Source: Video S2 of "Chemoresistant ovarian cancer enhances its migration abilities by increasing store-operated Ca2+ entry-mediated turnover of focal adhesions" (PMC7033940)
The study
The authors compare the human ovarian carcinoma line IGROV1 with sublines made resistant to cisplatin (CP) or to the plant extract SR-T100 (SRT) by stepwise drug exposure. They study focal adhesions, cell migration and store-operated calcium entry.

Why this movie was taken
It is one of three matching movies, one each for parental, CP and SRT cells; this one is the CP subline. No calcium-entry inhibitor is mentioned for it. Live cells transiently express EGFP-tagged vinculin, a focal adhesion protein, shown in greyscale in a single panel. Total internal reflection fluorescence (TIRF) microscopy shows only fluorescence close to the lower cell membrane (about 200 nm), so brightness reports vinculin near the surface the cell sits on. One image every 30 s for about 1 h (120 frames); the printed clock, read as minutes:seconds, runs from 00:00 to 59:30. Scale bar 20 µm.

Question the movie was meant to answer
How do vinculin-labelled focal adhesions in a cisplatin-resistant cell behave over an hour, for comparison with parental cells?

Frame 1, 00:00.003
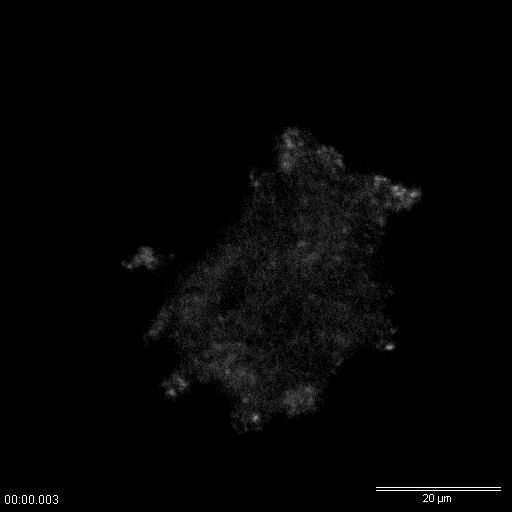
This cisplatin-resistant ovarian carcinoma cell holds its substrate through integrins, which talin links to actin inside the cell. In adherent cells generally, myosin II pulls on that actin and stretches talin, exposing sites that recruit vinculin and reinforce the link. Small nascent adhesions under a protruding edge either disassemble within minutes or mature under tension into elongated plaques. A migrating cell must keep building adhesions at the front and releasing them at the rear. Calcium entry can feed this cycle, for example through calpain cleavage of talin and through myosin activation. The movie asks how quickly this subline's adhesions turn over, for later comparison with parental cells.

At the start, the cell concentrates vinculin at its margin, in small puncta and patches at the tips of several lobes facing different directions, so no single front stands out. Few resemble long, mature plaques, which suggests mostly young or weakly loaded adhesions, though one frame cannot give their age. The dim haze beneath the body is probably unbound cytosolic EGFP-vinculin within TIRF range. One vinculin patch sits apart from the main footprint; it may be the foot of a protrusion whose connecting stalk arches above the TIRF zone, or a remnant left behind.

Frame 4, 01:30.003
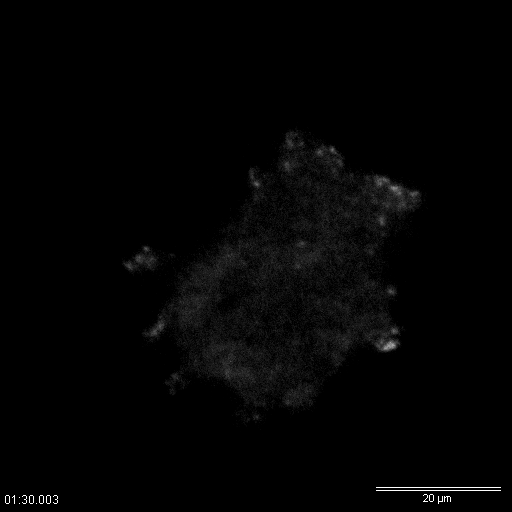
The cell is redistributing its adhesions, loading vinculin at some sites and losing it at others within 90 seconds. At one corner of the margin, a single punctum grows step by step into a broader, brighter cluster, and a small punctum strengthens farther along the same side. On the opposite flank, a faint streak condenses into a short, oblique adhesion. Meanwhile, the two neighbouring lobes between these sites lose most of their puncta, and the faint edge there draws in slightly.

The cytosolic haze dims too, perhaps from bleaching or a slight focus change, but neither explains simultaneous local gains. The growing sites are therefore probably recruiting vinculin as actomyosin loads talin, while the fading ones disassemble or lift out of the TIRF zone. Changes this fast fit young adhesions, although the outline barely moves, so this is local turnover without clear migration. The detached patch persists in place, which leaves its origin open.

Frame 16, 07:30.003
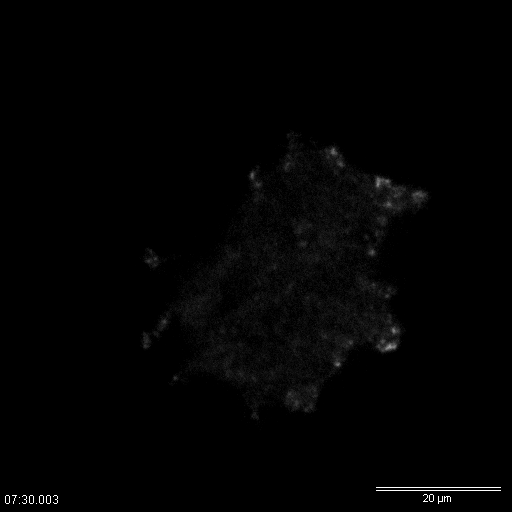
The cell is cycling its peripheral contacts within minutes while keeping a few anchors. The upper lobe pushes out slightly and fills with diffuse vinculin until about 04:30, then dims and draws back. A lobe on the lower flank flares near 05:30 and fades by 07:30. Such short, broad flares fit protrusions that touch down and fail to mature, though membrane dipping closer to the substrate would also brighten the vinculin signal. A patch under the cell body likewise appears and fades within about two minutes.

By contrast, two corners on the opposite side keep vinculin throughout, although its puncta rearrange, and new puncta line the concave edge between them. Tension along this edge may help sustain them. The short oblique flank adhesion breaks into smaller pieces.

The detached patch nearly vanishes, then reappears slightly nearer the cell, which makes a connected protrusion more likely than an abandoned remnant. With no overall displacement, this still looks like probing rather than migration.

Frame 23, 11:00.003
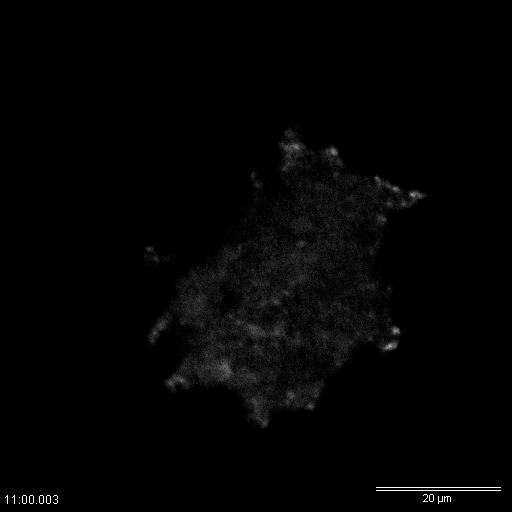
The cell is shifting its contact activity along its lower flank while the opposite side loosens. The lower lobe nearest the lower corner fills with vinculin until about 09:30 and fades; the next two lobes along that edge rise together from 09:00 and peak around 10:00, widening the footprint. Protrusion could have travelled sideways from the first lobe, probably as a wave of actin assembly, but two lobes rising at the same time fit a shared trigger or independent cycles just as well. As the farthest lobe's tip dims, a vinculin patch strengthens behind it, and faint streaks appear under the body by 11:00. These could be new ventral contacts, or membrane settling closer to the glass.

On the opposite side, the concave edge loses most of its puncta, so any tension there did not preserve them. Its two corners still hold vinculin, but in narrower clusters. The fragmented flank adhesion becomes a continuous streak again, so its breakup was remodelling rather than loss. The detached patch extends a faint tail toward the cell before dimming, further supporting a connected protrusion.

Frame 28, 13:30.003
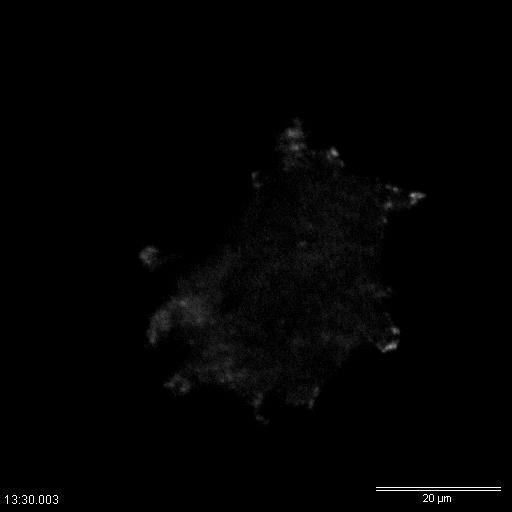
The cell is moving its contact activity from the lower lobes to the adjacent flank, which a sideways wave could produce but separate protrusion cycles could too. Diffuse vinculin builds just inside this flank by 12:30, then spreads outward to meet the old streak, which dims around 12:00 and returns broader, so the two form an arc by 13:30. This hazy signal probably reflects a protrusion settling onto the substrate, with cytosolic vinculin entering TIRF range, more than adhesion maturation. The detached patch also recovers on this side, larger and rounder.

Meanwhile, the ventral streaks broaden into scattered patches at 11:30 and disappear by about 12:30, so they were transient. One lower lobe empties to a few remnants around its tip, and its neighbour keeps mainly a narrow streak along one edge, perhaps the part still under tension.

The upper lobe extends slightly outward again. Both opposite corners keep compact clusters, although the upper one loses puncta behind its tip. The cell body stays in place.

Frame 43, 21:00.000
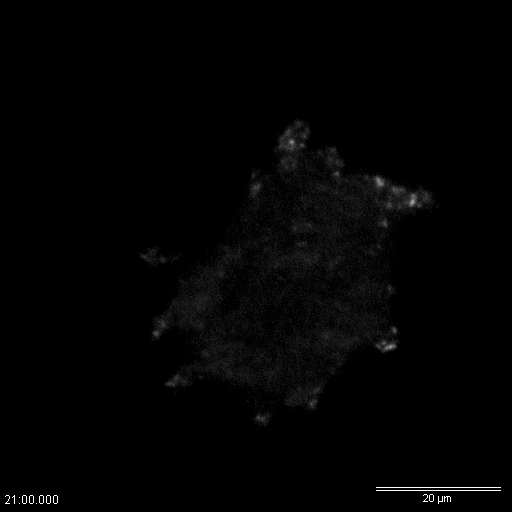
The cell is reactivating its upper opposite corner by protruding past an adhesion it already had. This corner thins to a few puncta by 16:00, then between 17:00 and 18:30 fills with vinculin and pushes slightly outward. By 21:00 a faint tip lies beyond a bright punctum, with another at the corner's base. New membrane probably settled first, then these sites strengthened under actomyosin pull. The upper lobe broadens too, while the lower corner keeps its compact cluster, dimming only briefly.

The flank's haze shrinks to a streak by 16:00 and nearly disappears by 17:00, before small puncta return, supporting transient membrane contact over maturation. The detached patch also vanishes, then returns near 20:00 with a tail toward the cell.

One lower lobe flares around 15:00–16:00, then its neighbour on the side away from the flank. The order along this margin is now reversed, so semi-independent protrusion cycles fit better than one travelling wave. Weak ventral patches peak near 18:30 and fade. The cell still does not migrate.

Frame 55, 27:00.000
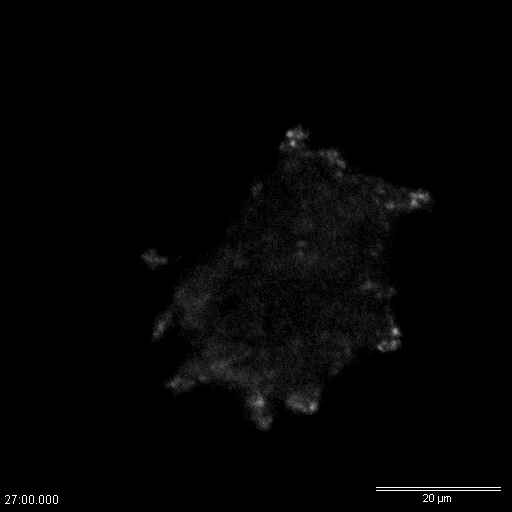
The cell is reusing the same peripheral sites. The middle lower lobe's tip gains vinculin at 22:00 and nearly empties by 24:00–25:00. From about 25:00 it returns as two puncta, at tip and base, which merge into a filled lobe by 27:00, when its neighbour toward the lower corner also flares. The lobe nearest the flank fills earlier, between 23:00 and 25:30, so the lobes keep separate timing. Refilling at the same spots suggests these lobes partly lift away and resettle, or keep integrin contacts that recruit vinculin again, so my earlier reading of failed protrusions was too simple. The detached patch also nearly vanishes by 24:00 and returns in place.

Many sites dim around 24:00, perhaps partly from focus, but the flank streak brightens from 23:00 to 25:00 and persists, so it was probably gaining load-bearing vinculin.

The upper lobe draws back slightly as its signal narrows to tip puncta, and the upper opposite corner likewise loses vinculin at its base and concentrates it near the tip, consistent with selective reinforcement under tension. The lower corner recovers its cluster, and a short patch forms inward from the concave edge. The cell still stays in place.

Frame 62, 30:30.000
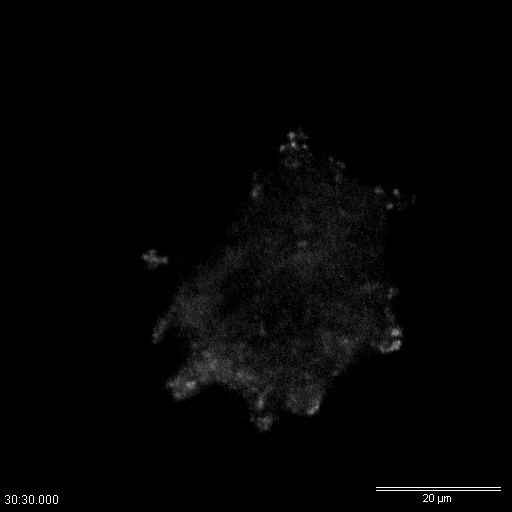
The cell is handing contact activity from one lobe to another while the upper opposite corner gives way. That corner's tip loses most of its vinculin by 29:00, leaving a few puncta nearer its base and a faint remnant beyond. The tip reinforcement I proposed at 27:00 was therefore short-lived, and the outer contacts probably disassembled or peeled off as the protrusion drew back.

On the lower flank, the lobe nearest the flank streak thins until 28:00, regains vinculin at its tip by 29:00, then fills inward toward the body by 30:30, with a bright punctum inside. This order suggests a retained tip contact that recruited vinculin again before the membrane behind it settled. The lobe farthest from the streak peaks near 27:30–28:00, then keeps mainly an outer-edge band.

The flank streak brightens at 28:00 but thins by 30:30, so any load-bearing gain was temporary. The lower corner and detached patch persist, and the cell body stays in place.

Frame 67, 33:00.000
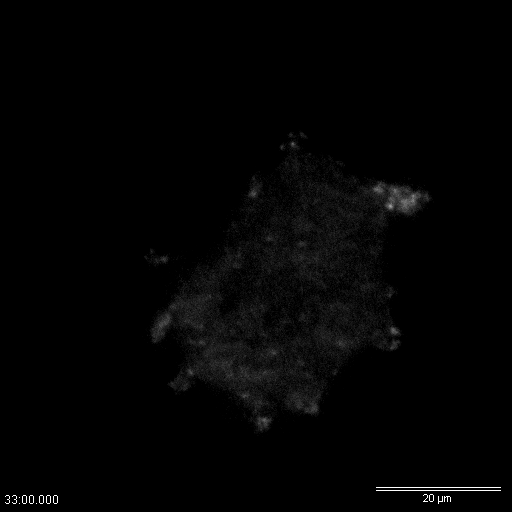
The cell is re-engaging the upper opposite corner while its lower contacts weaken. Vinculin returns among this corner's surviving puncta from 31:00, then between 32:00 and 33:00 fills the corner and extends about 2 µm farther out. The old puncta remain in place inside the refilled area, so the corner's loss at 30:30 was only partial: retained contacts probably held the site while membrane lifted, then actin-driven protrusion pushed it outward again. The signal's diffuse spread suggests membrane settling plus new vinculin recruitment, not yet mature plaques.

Along the lower flank, vinculin flares beneath the concave edge between two lobes at 31:00, spreads inward and fades by 33:00, perhaps a contact zone relaxing as the ventral membrane shifts. The neighbouring lobes dim too. The flank streak broadens at 32:00 and stays wider than at 30:30, so it has been reused again. The upper lobe, lower corner and detached patch lose vinculin, partly perhaps through focus, but the corner's gain shows local control. The cell body still does not advance.

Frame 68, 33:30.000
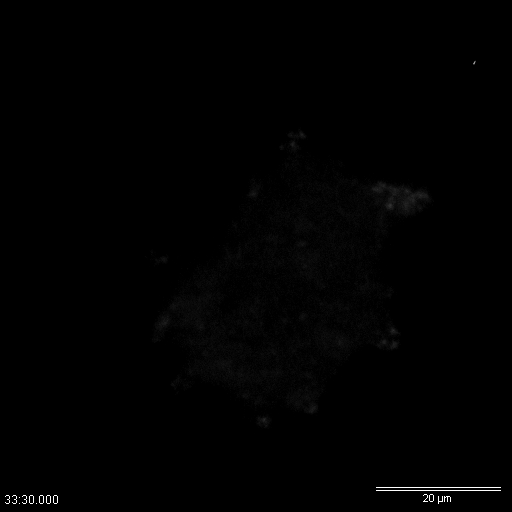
The cell probably keeps most of its contact layout over these 30 seconds, although vinculin signal drops almost everywhere at once, to about a quarter in the haze under the body. The adhesion sites and the cytosolic haze dim together, while the puncta stay as sharp as before and the refilled upper opposite corner holds its shape, which points to an illumination change more than a focus change. Bleaching is rarely this abrupt, and adhesion disassembly would not also remove the haze. A rapid lift of the whole ventral membrane is possible but less likely with the footprint unchanged.

Local changes stand out against this shared loss. The lower corner shows a distinct inner punctum beside its two tip puncta, where the signal was only diffuse at 33:00, which suggests vinculin recruitment or clustering. The upper lobe keeps its small puncta and loses proportionally less than the haze, so it is probably recruiting vinculin. The two lower lobes nearer the flank instead lose nearly half more than the haze accounts for, so they are probably releasing contacts or lifting. The detached patch and flank streak also become fainter, but by little more than the general drop, so their dimming is not good evidence of release.

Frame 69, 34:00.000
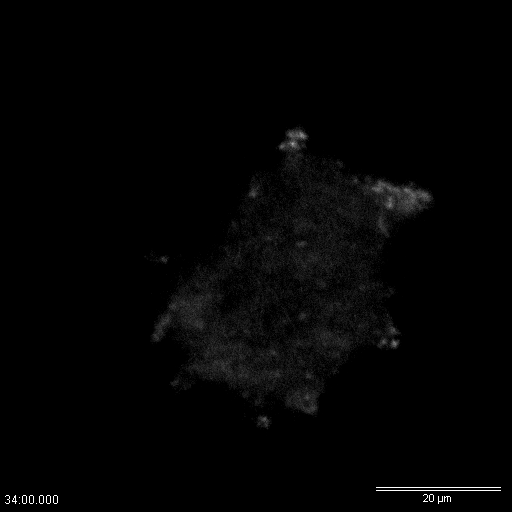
The cell has kept most of its contact layout: vinculin signal returns at most adhesions and in the cytosolic haze together, within 30 seconds and at the same sites. Bleaching cannot reverse like this, and wholesale adhesion disassembly would be unlikely to rebuild in the same pattern, so the dip at 33:30 was most likely an illumination change.

The recovery is uneven, which shows some local control. The upper lobe's tip puncta brighten about fourfold over 33:00 and merge into a compact cluster, while the haze only regains its former level, so this lobe is probably recruiting vinculin. The two lower lobes nearer the flank go the other way: they recover only about 40–50% of their 33:00 signal, leaving mainly tip puncta, so their loss of contact is real or their membrane has lifted. The lower corner keeps its inner punctum beside the two outer ones, supporting a real contact there. A short streak becomes clear along the concave edge just below the upper opposite corner, where tension may align a contact. The detached patch regains only about half its signal, so it has probably lost vinculin or lifted slightly. The cell body stays in place.

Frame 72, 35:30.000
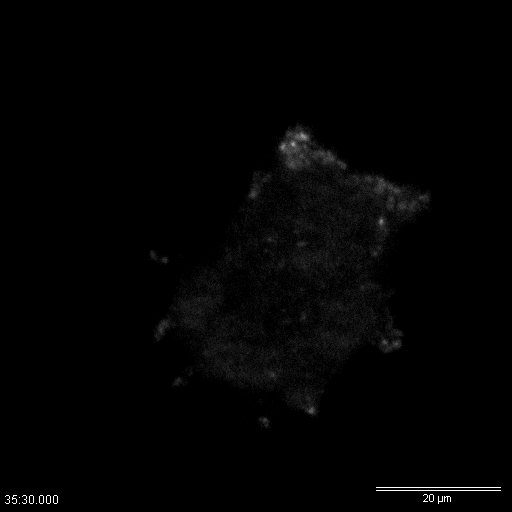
The cell is shifting contact activity from the upper opposite corner to the upper lobe. Vinculin in the lobe builds behind the retained tip cluster, fills inward by 35:00, then extends along the adjoining edge toward the corner by 35:30. This tip-first order repeats what a lower lobe did at 29:00–30:30, so a held tip contact probably comes first, followed by nearby membrane settling and recruiting vinculin. Meanwhile, the corner loses its diffuse vinculin but keeps its outline and a patchy band toward its base, suggesting that most of its refill was short-lived.

The streak below that corner gains a bright punctum by 35:00 and lengthens along the concave edge to a second, fainter spot. Its growth while the haze dims favours local recruitment, plausibly under edge tension. The lower lobe nearest the lower corner narrows to a bright tip punctum, and the other two lower lobes keep only small, isolated tip puncta as the membrane behind them leaves TIRF range or loses its contacts. The detached patch returns as two puncta, so its dimming at 34:00 was temporary. The cell body still does not advance.

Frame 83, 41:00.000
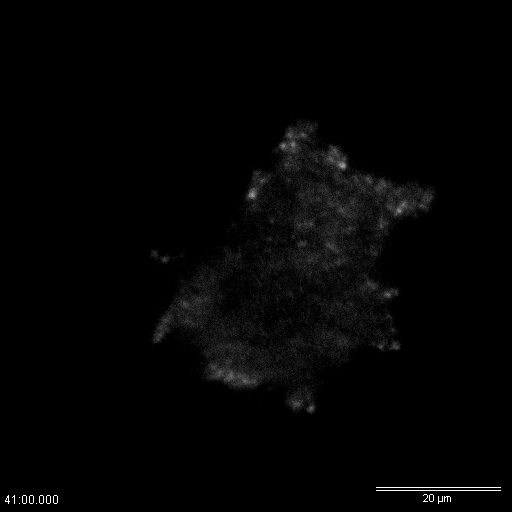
The cell is strengthening one lasting contact and rebuilding others, while giving up part of its lower margin. The punctum beside the upper lobe, faint until 36:00, brightens from 37:00 and about doubles by 40:30 with no matching rise in the haze, so it is probably recruiting vinculin locally. Two lower-lobe tip puncta vanish by 36:30 and do not return, leaving the lobe nearest the lower corner as the only bottom lobe. From 39:00 vinculin builds into a band about 9 µm long, set several micrometres behind the lost tips. The outer membrane probably released or lifted, and the edge re-engaged farther in.

Along the concave edge, the cell extends a small new protrusion by 40:00, while the lower corner's cluster thins to a few puncta. The upper opposite corner refills by 37:30 and gains a bright focus on its underside by 40:00, so my hand-over to the upper lobe was too simple. That lobe thins to discrete puncta by 39:00, then partly refills, and its shoulder forms a compact cluster by 41:00.

The flank streak nearly disappears by 38:00, flares at 39:30 and stays elongated. Small ventral puncta come and go around 38:00, and blotchy ventral vinculin then spreads under the upper body, from new contacts or settling membrane. The cell body stays in place.

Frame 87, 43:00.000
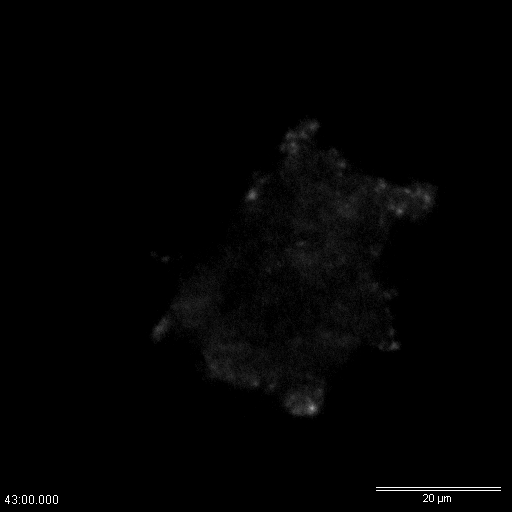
The cell is withdrawing its ventral and lower-edge contacts while strengthening the bottom lobe. Vinculin under the upper body peaks as a broad haze at 41:30–42:00 and mostly fades by 43:00. Spread this wide and lost this fast, it was probably mainly membrane settling and lifting rather than many new adhesions. One small spot remains there, but it has stayed at the same place since the start and brightens and dims with the haze, so it is not a product of this flare and may not be a contact. The long lower band peaks at 41:30 and breaks up by 42:30, so the re-engagement I described at 41:00 was brief.

The bottom lobe's tip punctum brightens by 41:30, and vinculin then fills the lobe behind it, another case of a held tip contact preceding refilling. This gain, while the haze dims elsewhere, argues for local recruitment. Flank streak at 39:30, band at 41:30 and bottom lobe by 42:30 peak in that order, so activity along this margin now runs away from the flank.

The upper opposite corner keeps its underside punctum and gains vinculin along its upper and outer rim, perhaps as contacts form at a protruding edge. The compact shoulder cluster nearly disappears, whereas the punctum on the upper lobe's other side persists. The small concave-edge protrusion also weakens. The cell still does not advance.

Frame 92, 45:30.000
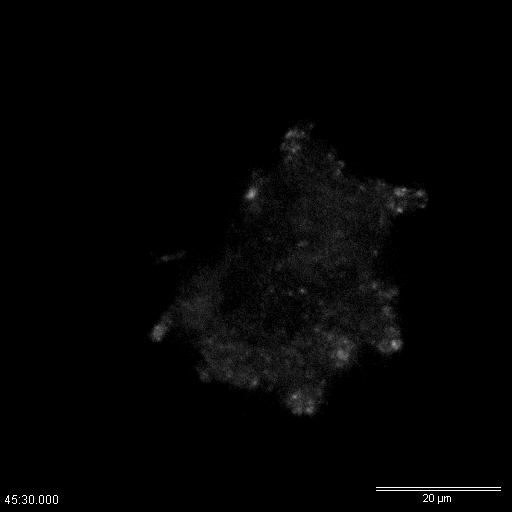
The cell is reinforcing the side around its lower corner while the upper opposite corner gives up its outer rim. Vinculin strengthens at the lower corner by 43:30, then joins it to the small concave-edge protrusion as a chain of puncta by 44:30, so that protrusion's weakening at 43:00 was brief. Between this corner and the bottom lobe, a hazy zone appears near 44:30 and condenses into a bright-centred patch by 45:30. Membrane probably settled there first and a contact then clustered, so the tip-first order is not a general rule.

The flank-side end of the re-formed lower margin flares at 43:30–44:30 and fades by 45:30. The upper opposite corner draws back about 1 µm, keeping discrete puncta, while the bottom lobe's single tip punctum gives way to several.

A tiny ventral punctum strengthens from 44:00 under the lower body, about 7 µm from the long-standing spot, perhaps a new contact under the body. The detached patch again extends toward the cell, which still does not advance.

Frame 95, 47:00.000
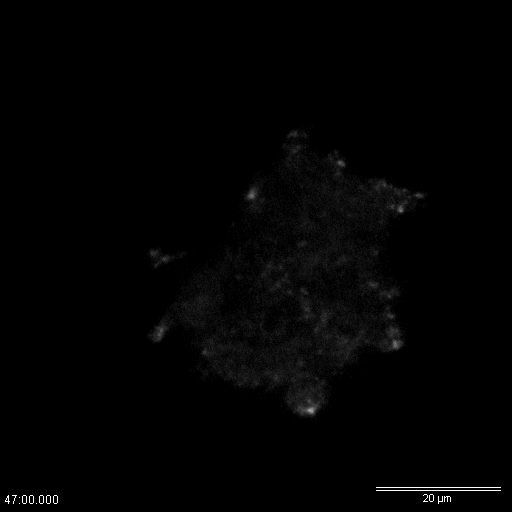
The cell is forming a scattered set of ventral contacts while abandoning the one it had just clustered at the margin. Several small vinculin puncta appear under the body at 46:00 and extend by 46:30 into two loose groups beside the spot seen earlier, then dim by 47:00. Their discreteness while the haze dims argues for local vinculin recruitment more than membrane settling, probably into nascent contacts under little load.

The patch between the lower corner and bottom lobe fades by 46:30 and is gone by 47:00, so its bright centre did not mature. The bottom lobe instead concentrates its vinculin at one outer-edge site, probably reinforced by actomyosin pull.

The upper opposite corner narrows to a thin tip but keeps its underside punctum, and the upper lobe weakens, whereas the puncta between them recover. The detached patch gains vinculin at its outer end, which forks by 46:30, perhaps as a protrusion re-engages there. The cell body stays in place.

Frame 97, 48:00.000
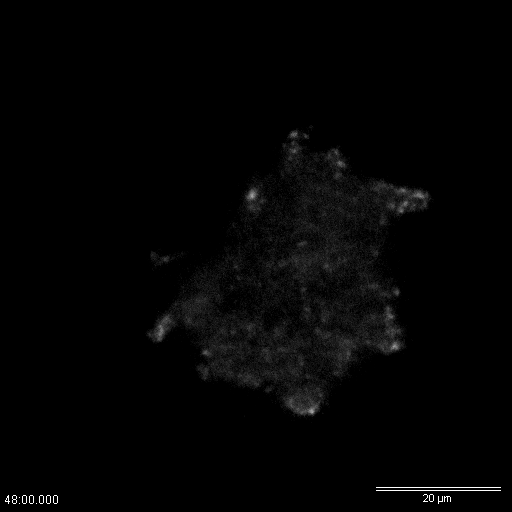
The cell is re-engaging its upper opposite corner, mostly in the last 30 seconds. The thin tip and underside punctum seen at 47:00 are still there at 47:30. By 48:00 vinculin lines both rims of a broader wedge, and its tip reaches slightly farther out. The retained contacts probably held the site while actin-driven protrusion widened it and new membrane recruited vinculin along its edges.

The haze under the body also rises at 48:00, from focus or membrane settling, so the smaller gains at the upper lobe and its neighbouring puncta are less certain. The bottom lobe keeps its bright outer-edge site while vinculin spreads more evenly through the lobe behind it, so the reinforcement proposed at 47:00 still holds and the refill again lies behind a retained edge contact. Against the haze's rise, the detached patch dims, probably losing vinculin locally or lifting. The two ventral groups mostly dissolve by 47:30, as expected of nascent contacts, leaving the older spot. The lower corner keeps its chain of puncta, and the cell body stays in place.

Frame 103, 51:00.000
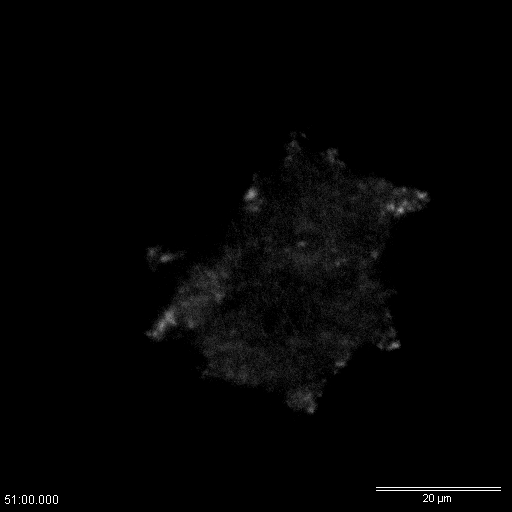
The cell is passing contact activity sideways along its lower margin toward the flank. The bottom lobe's outer edge stays bright and sharpens at 48:30–49:00, the margin between it and the flank fills into a band by 49:30, and the flank streak strengthens at 50:00–50:30 as that band fades. By 51:00 a hazy zone has spread inward behind the streak, and the detached patch on this side has recovered. A laterally travelling actin wave could produce this order, but at 39:30–42:30 the same sites peaked in the opposite order, so independent cycles that happen to overlap are as likely. The band was probably mostly settling membrane with brief contacts, whereas the streak, which dimmed at 49:00, was reused again.

The upper opposite corner keeps its wedge, with the strongest puncta on its underside, so this re-engagement has lasted three minutes. The lower corner loses most of its chain but holds tip puncta, while a small punctum appears at the margin between it and the bottom lobe. The older ventral spot persists, and the cell body stays in place.

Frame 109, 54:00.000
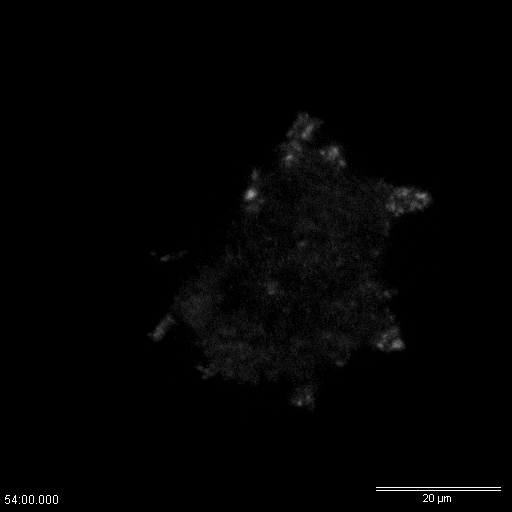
The cell is extending its upper lobe while releasing contacts on the flank. The lobe tip advances roughly 3 µm past its old puncta, mostly between 51:30 and 53:00, and vinculin then spreads through the new area while a base punctum strengthens by 54:00. Actin-driven protrusion probably pushed membrane out from contacts already held. Part of the advance may be membrane touching down.

The flank's hazy zone dims sharply at 52:00 and is near background by 54:00, and its streak dims, so the flank activity does not leave a lasting contact. The detached patch loses its outer end by 52:00, leaving a thin, fading streak pointed toward the cell.

The upper opposite corner first narrows to a thin tip and underside puncta by 52:30, then refills chiefly after 53:30, once more on contacts it had kept. The lower corner fills behind a tip punctum that was already bright, another tip-first case. The bottom lobe loses its edge punctum and draws in. A ventral spot appears by 53:30, while the bright punctum beside the upper lobe persists throughout. Gains against a dimming haze favour local recruitment, but the cell body stays in place.

